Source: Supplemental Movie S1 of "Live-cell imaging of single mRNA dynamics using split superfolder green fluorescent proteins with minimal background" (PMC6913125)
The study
The authors build and test fluorescent tags for mRNA in living human U2OS osteosarcoma cells. Superfolder GFP is split into non-fluorescent fragments, designed to reassemble and fluoresce when brought together on the target mRNA.

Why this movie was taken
It is the time-lapse behind a figure on the movement of single mRNAs labelled with the three-part (tripartite) version. The untreated cell expresses GFP1-9, MCP-GFP10 and PCP-GFP11 (the coat proteins MCP and PCP carry a nuclear localization sequence), plus a reporter mRNA encoding tagRFP657 with 12 MS2-PP7 binding-site pairs in its 3' untranslated region. One greyscale panel shows sfGFP fluorescence; a reassembled sfGFP on reporter mRNA should appear bright. Live wide-field imaging, 150x objective, 20 frames per second (50 ms exposure), 100 frames, printed clock 0.00 to 4.95 s, played in real time. Scale bar 10 µm. The paper's figure outlines the cell and nucleus; the movie frames carry no outlines.

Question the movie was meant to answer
Where in the cell can labelled mRNA particles be detected, and how do they move in different compartments over a few seconds?

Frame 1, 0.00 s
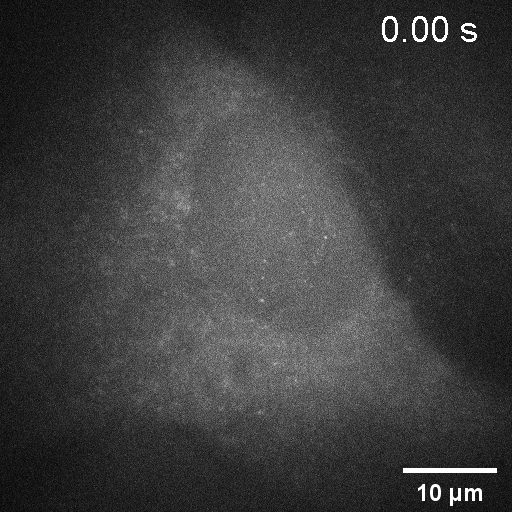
This U2OS cell carries an mRNA tag designed to stay dark until its parts meet. On each reporter transcript, MCP and PCP bind neighbouring MS2 and PP7 hairpins, bringing GFP10 and GFP11 together so that GFP1-9 can complete the barrel. Twelve pairs per 3' UTR concentrate many sfGFPs on one molecule, making it a diffraction-limited point. In earlier work, assembly and chromophore maturation took minutes or longer, so five seconds should report the movement of mRNAs already labelled: diffusion through the nucleoplasm, pauses, or travel in the cytoplasm.

The cell already holds a few candidate mRNPs. Several sharp points lie within a large, smooth oval that is probably the nucleus, bordered below by slightly brighter, more textured cytoplasm; fainter points lie in that cytoplasm. The nucleus does not stand out above the cytoplasm although both coat proteins carry an NLS, as expected if unbound fragments are dark. The weak haze throughout the cell could be autofluorescence, some off-target reassembly and out-of-focus light. The blurry granular cluster beside the nucleus may be autofluorescent vesicles rather than mRNA. One still frame cannot establish that any point is a single mRNA, or whether it is mobile.

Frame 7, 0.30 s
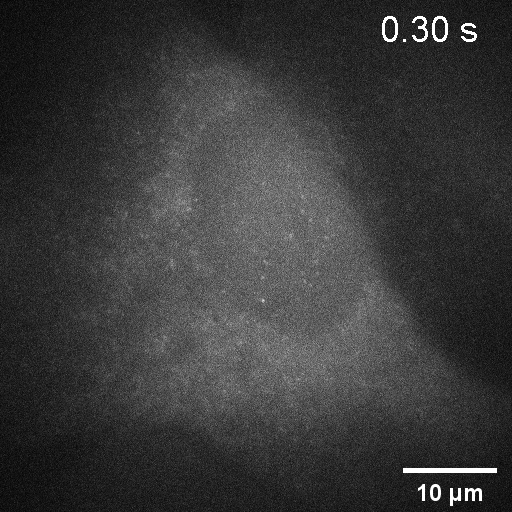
Nuclear particles are held in place, while at least one cytoplasmic particle drifts. The brightest persistent one, low in the nucleus, is there in every frame and shifts by less than 0.1 µm in 0.3 s. A fainter neighbour about 2.4 µm above it also stays put. In fibroblasts carrying the same twelve-pair hairpin array, nuclear mRNAs averaged 0.04-0.05 µm²/s and more than half were stationary (PMC13197786). Free diffusion at 0.05-0.1 µm²/s would typically carry a particle 0.25-0.35 µm here, so these two are probably restrained: mRNPs corralled by chromatin, transcripts still at a gene, or possibly tag aggregates.

The sharp particle toward the nucleus's outer side dims by more than a third within 50 ms but stays at its site, and from 0.05 s a second, fainter particle is distinct about 1 µm beside it. Photon noise could explain much of such dimming in faint points.

In the cytoplasm about 6 µm from the nucleus, a particle can be followed through every exposure and shifts about 0.3 µm, as a slowly diffusing mRNP or a vesicle might. Many other cytoplasmic points last too few exposures to follow. The juxtanuclear cluster keeps its place, still consistent with vesicles.

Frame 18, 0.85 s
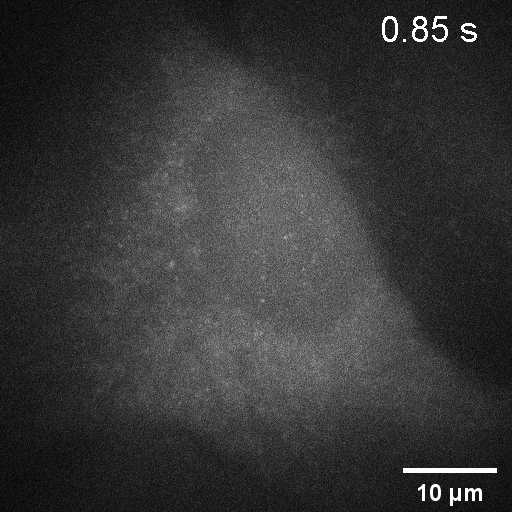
The nucleus holds its visible particles at fixed sites, while a cytoplasmic one wanders. The brightest low particle and its fainter upper neighbour remain within about 0.1 µm for another 0.55 s, when free diffusion at 0.1 µm²/s would carry them roughly 0.5 µm, strengthening the case for restraint. The lower one dims, flares near 0.60 s and dims again; this exceeds photon noise only modestly, so blinking or slight axial movement may add to it.

In mid-nucleus, two particles about 0.5 µm apart are visible together from about 0.35 s, and the second then becomes the brighter. That is two neighbours, not one mRNP taking a diffusive step. Toward the outer nucleus several fainter points keep recurring at the same sites, as restrained mRNPs near the noise limit would.

The drifting cytoplasmic particle stays in view until 0.60 s, about 0.9 µm from its start, much of that in its last 50 ms. This is compatible with diffusion, though one path cannot tell an mRNP from a vesicle. Closer to the nucleus, another cytoplasmic point keeps its place throughout and brightens near 0.75 s, so it may be an anchored mRNP or a vesicle. Neither export nor directed transport is demonstrated.

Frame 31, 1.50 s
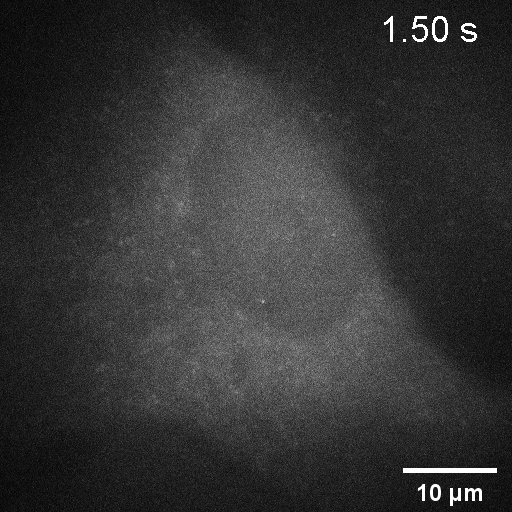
The nucleus continues to hold its visible particles, with no clear case of one roaming. The lowest one is still within about 0.1-0.2 µm of its starting position after 1.5 s, when free diffusion at 0.1 µm²/s would typically carry it nearly 0.8 µm. It dims near 1.40 s and is bright again at 1.50 s, which fits blinking, small axial motion or photon noise, not bleaching alone. Its upper neighbour fluctuates but remains at its site to the end of the interval.

Of the two mid-nuclear neighbours, the one that had become brighter stays strong until about 1.25 s and then weakens to intermittent signal; the other is faint throughout. Both keep their positions, so a loosely corralled pair fits.

Toward the outer nucleus, two particles about 1 µm apart share the interval. One is the brighter near 1.20-1.30 s and the other at 1.50 s, but both are detectable in most exposures. They could be mistaken for a fast mRNP jumping between sites; two stationary particles of varying brightness explain them better.

The cytoplasmic point beside the nucleus stays in place, and no export is visible.

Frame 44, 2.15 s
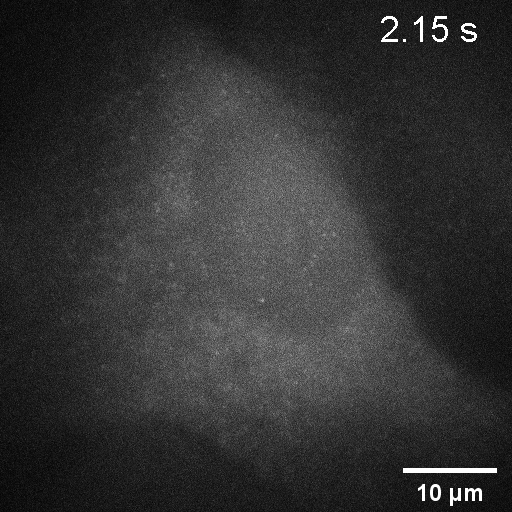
Restraint is common among the visible nuclear particles. The two toward the outer nucleus stay at their sites about 1 µm apart, both clear at 1.80, 1.95 and 2.15 s.

The lowest particle remains within about 0.2 µm of its start after 2.15 s, when free diffusion at 0.1 µm²/s would carry it about 0.9 µm. Its upper neighbour is bright at 1.80-1.95 s and weaker but still present at 2.15 s. For such faint points, photon noise alone produces most of the flicker, so their coming and going need not mean movement through focus. The recurring positions are better evidence of confinement. Chromatin corralling, gene attachment or tag aggregation could each explain it.

The cytoplasmic point beside the nucleus brightens and dims in place. Near the juxtanuclear cluster, another cytoplasmic point can be followed from 1.70 to 2.15 s; it moves about 0.5 µm, part of the way back, and out again. That wandering resembles local diffusion more than a directed run, in an mRNP or a vesicle. Other mRNPs may move too quickly to form sharp points within an exposure, and no export is seen.

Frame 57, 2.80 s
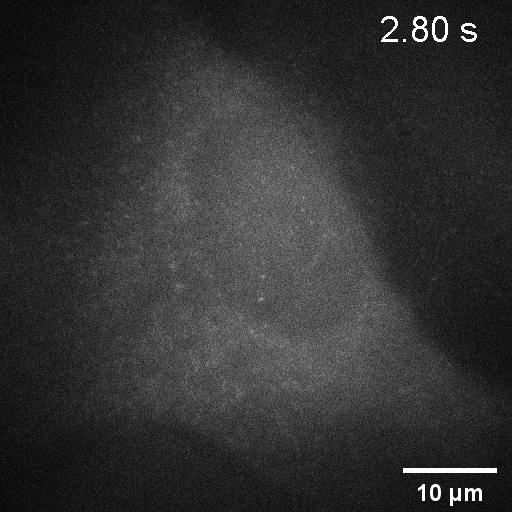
The slow population now includes candidate mRNPs on both sides of the nuclear boundary. In the nucleus, the lowest particle stays within about 0.2 µm of its start after 2.8 s, whereas free diffusion at 0.1 µm²/s would carry it about 1 µm. Its upper neighbour fluctuates at its old site and is bright by 2.80 s, and the outer pair stays at its two sites while varying in brightness. The particles do not shift together, so the whole nucleus is not simply drifting.

In the cytoplasm, the anchored point has a second one about 2 µm from it, clearest toward 2.80 s and shifting a few tenths of a micrometre since about 2.4 s. It is less tightly held than the nuclear particles. Such slow particles could be mRNPs on polysomes, ER or cytoskeleton, or vesicles.

Another point lingers just outside the lower nuclear border from about 2.15 s. It lies roughly 1 µm to the cytoplasmic side of the visible nuclear edge, so an mRNP held in perinuclear cytoplasm fits better than one docked at the envelope, although a sloping nucleus leaves room for error. It does not cross, and export remains undemonstrated.

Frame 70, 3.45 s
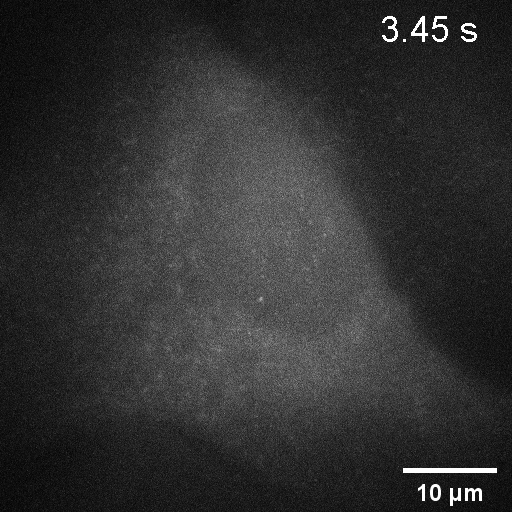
Nuclear restraint persists, and most recognisable particles stay at fixed sites. The lowest one stays within about 0.1 µm over this interval, although free diffusion at 0.1 µm²/s would have carried it more than 1 µm since the start. Its drift implies at most a few thousandths of a µm²/s, of the order expected for chromatin, so tethering to chromatin or a gene is plausible; an aggregate trapped there remains possible. It is still bright at 3.45 s, so bleaching has not exhausted its sfGFPs.

Its upper neighbour fluctuates in place, and a point about 1.6 µm beyond that is clear at 2.90 s and recurs near 3.25 s. Toward the outer nucleus the pair holds its sites.

The cytoplasm behaves less rigidly. The companion of the anchored particle moves about 0.5 µm in this interval, still within what slow or corralled diffusion would give. From about 3.0 s the anchored particle itself is accompanied by a second spot roughly 0.4 µm away, either another particle or a brief displacement. Both look blurrier than the nuclear points, as moving or extended objects would, so vesicles remain possible. The point outside the nuclear border fades by 2.90 s, with weak signal nearby afterwards; no export is visible.

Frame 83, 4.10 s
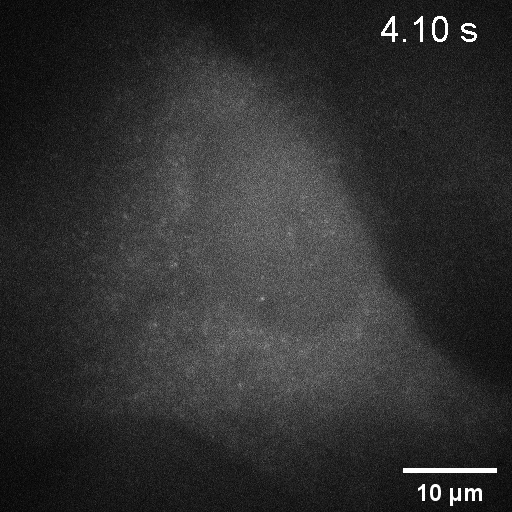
The nucleus still holds its labelled particles at fixed sites, and they fluctuate independently. The lowest one stays within about 0.15 µm over this interval, although free diffusion at 0.1 µm²/s would have carried it about 1.3 µm since the start. It is especially bright near 3.65 s. Its upper neighbour, about 2.3 µm away, is weak near 3.65 s and strong again at 3.80-4.00 s without leaving its site; the point 1.6 µm beyond it shows again at 4.00 s. The outer pair also remains. Lamp flicker or focus drift should affect them together, so separate causes are needed. For the faint points photon noise is enough for most of the change; the brightest one's extra flicker could be blinking or slight axial movement inside a chromatin pocket.

In the cytoplasm, the second spot about 0.4 µm from the anchored particle strengthens and is the brighter by about 4.10 s, so this object is either two particles or one that shifts between neighbouring positions. The companion farther below has moved on by several tenths of a micrometre since the previous interval began, ending over 2 µm from them. Slow, restless motion of that kind fits an mRNP in cytoplasm or a vesicle. No export is visible.

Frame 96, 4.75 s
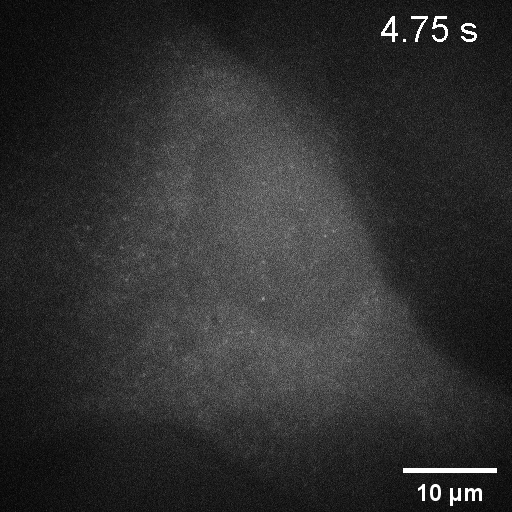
Confinement still dominates what can be tracked in the nucleus. The lowest particle has stayed within about 0.2 µm of its start for 4.75 s, against roughly 1.4 µm expected for free diffusion at 0.1 µm²/s. It dims near 4.30 s and recovers in place, so bleaching is not the cause. Its upper neighbour is faint, while the particle beyond that brightens at 4.75 s. The outer pair remains about 1.1 µm apart at 4.75 s, and a particle about 4 µm inward recurs at one site until 4.65 s. Chromatin-bound mRNPs fit, but aggregates remain possible.

Just outside the lower nuclear border, a point is strong at 4.20 s and persists through most of the interval, moving only about 0.1 µm from 4.35 s. Its position about 1 µm to the cytoplasmic side suggests an mRNP held in perinuclear cytoplasm more than one docked at the envelope; it does not visibly cross.

The anchored cytoplasmic object is now represented mainly by the spot about 0.4 µm from its earlier position. Farther from the nucleus, a particle stays still from 4.15 to 4.40 s and then moves about 0.7 µm by 4.55 s. This could be an mRNP or vesicle released from a brief hold, but so short a path is not evidence of motor transport.

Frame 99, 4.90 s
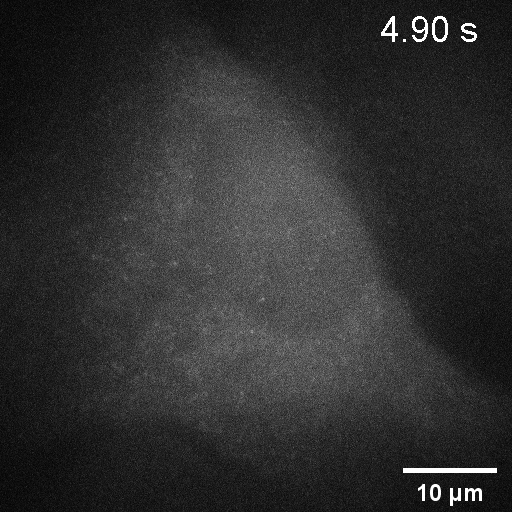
The cell ends the movie with labelled particles still held at sites on both sides of the nuclear boundary. The lowest nuclear particle weakens at 4.80 s and recovers within about 0.1 µm; after 4.9 s it is still near its start, where free diffusion at 0.1 µm²/s would have carried it about 1.4 µm. The outer pair weakens after 4.75 s but is detectable again at 4.90 s, while a particle a few micrometres inward is clear at 4.80 s. Photon noise could account for most of these changes in the faint points.

The particle just outside the lower nuclear border stays bright and in place, with no crossing. A second perinuclear cytoplasmic particle, about 5 µm from it below the nucleus, wanders within about 0.4 µm of one spot. The cytoplasmic point beside the nucleus brightens in place. These may be anchored mRNPs or vesicles.

Confinement describes only the particles sharp enough to track: quickly moving mRNPs blur or leave focus, so their share is unknown, and neither transport nor export is demonstrated.

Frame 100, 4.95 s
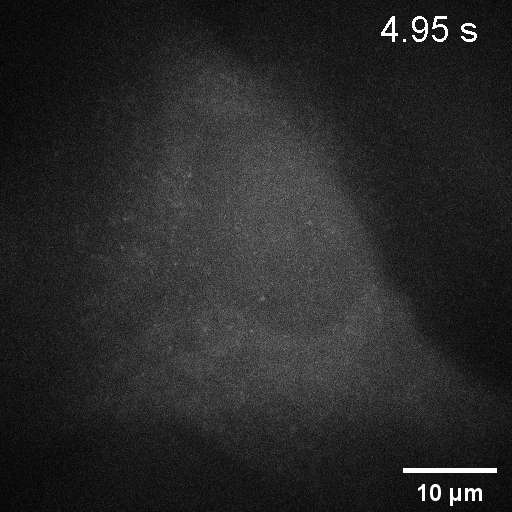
The cell changes little in these last 50 ms: the lowest nuclear particle stays in place within localization error, and the particle just outside the nuclear border keeps its site without crossing, so restraint still fits both. The whole field, including the area outside the cell, is about 15% dimmer in this final exposure, so uniform dimming here says nothing about the tag.

Toward the outer nucleus, a point becomes clear at 4.95 s about 2 µm from the outer pair. It lies at a site where a particle has recurred since the start, so it is a restrained particle brightening, not an mRNP that jumped. In the cytoplasm, the point beside the nucleus weakens while those below the nucleus remain; with the field-wide dimming and photon noise, these changes carry no biological reading.

Overall, nuclear candidates stay nearly stationary at more than a dozen recurring sites, while cytoplasmic ones include held particles and others that drift several tenths of a micrometre within about half a second. The movie shows no export or directed transport, and cannot separate mRNA from tag aggregates or vesicles.

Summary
The tag stays dark until MCP-GFP10 and PCP-GFP11 bind neighbouring MS2 and PP7 hairpins and GFP1-9 completes the barrel; twelve pairs per 3' UTR can make one mRNP a bright point. At 0.00 s, the cell already holds candidate mRNPs in the nucleus and fainter ones in the cytoplasm. The lowest nuclear particle stays within about 0.2 µm of its start to 4.95 s, where free diffusion at 0.1 µm²/s would carry it about 1.4 µm. More than a dozen other nuclear sites recur in both halves of the movie, including an outer pair about 1 µm apart that is visible almost throughout; alternating brightness near 1.50 s imitates a jump. Much of the faint points' flicker is photon noise. The cytoplasm is livelier: one particle drifts 0.9 µm by 0.60 s, another about 0.5 µm between 1.70 and 2.15 s, and a third stays still and then moves 0.7 µm by 4.55 s. Others are held, including one just outside the lower nuclear border, which never visibly crosses.

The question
Largely yes, for particles slow enough to form sharp points. The cell shows candidate labelled mRNAs in both compartments, and they move differently. In the nucleus, compare the lowest particle at 0.00, 1.50, 2.80 and 4.95 s, and the outer pair at 0.05, 1.80 and 4.75 s: tethering, corralling or aggregation could explain their immobility. In the cytoplasm, neighbouring exposures share far more linkable moving points than frames in shuffled order, and the signal pattern spreads with time at roughly 0.05 µm²/s, against under 0.01 µm²/s in the nucleus. This contrast agrees with fibroblasts carrying the same hairpin array, where nuclear mRNAs were mostly stationary and cytoplasmic ones diffused about twice as fast (PMC13197786). Vesicles may contribute to the cytoplasmic motion here, and fast mRNPs in either compartment would blur away. Directed transport and export are not seen. Without the reporter's own signal or a hairpin-free control, identity as mRNA is inferred.

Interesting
1. Nuclear sites are unevenly distributed: three lie in a rough line about 4 µm long, and many others cluster toward the outer nucleus. They shift by 0.1-0.4 µm independently, not as one drifting nucleus. They could lie in chromatin-poor channels or around nucleoli, or near transcription sites; chance is possible. High confidence in the recurring sites, low in their meaning. Test: image DNA and nucleoli alongside, add intron FISH, and block transcription to see whether they vanish.

2. The granular cluster beside the nucleus fades strongly between 0.00 and 2.80 s, losing most of its excess over its surroundings, while the lowest nuclear particle stays visible. Bleaching of vesicular autofluorescence fits, as does movement out of focus. The haze declines more gradually, but so does the area outside the cell, so not all of that is cellular bleaching. Moderate confidence that the cluster differs from the tagged particle. Test: untransfected cells, a lysosome dye and emission spectra.

3. The border particle occupies one place from about 2.15 to 2.85 s, and again from 4.20 s, where it moves only about 0.1 µm from 4.35 s to the end. It sits about 1 µm to the cytoplasmic side of the visible nuclear edge, so anchoring to perinuclear ER or cytoskeleton is likelier than docking at a pore. High confidence in recurrence, low in the cause. Test: two-colour tracking with a labelled nucleoporin and an ER marker in several focal planes, with export blocked or not.

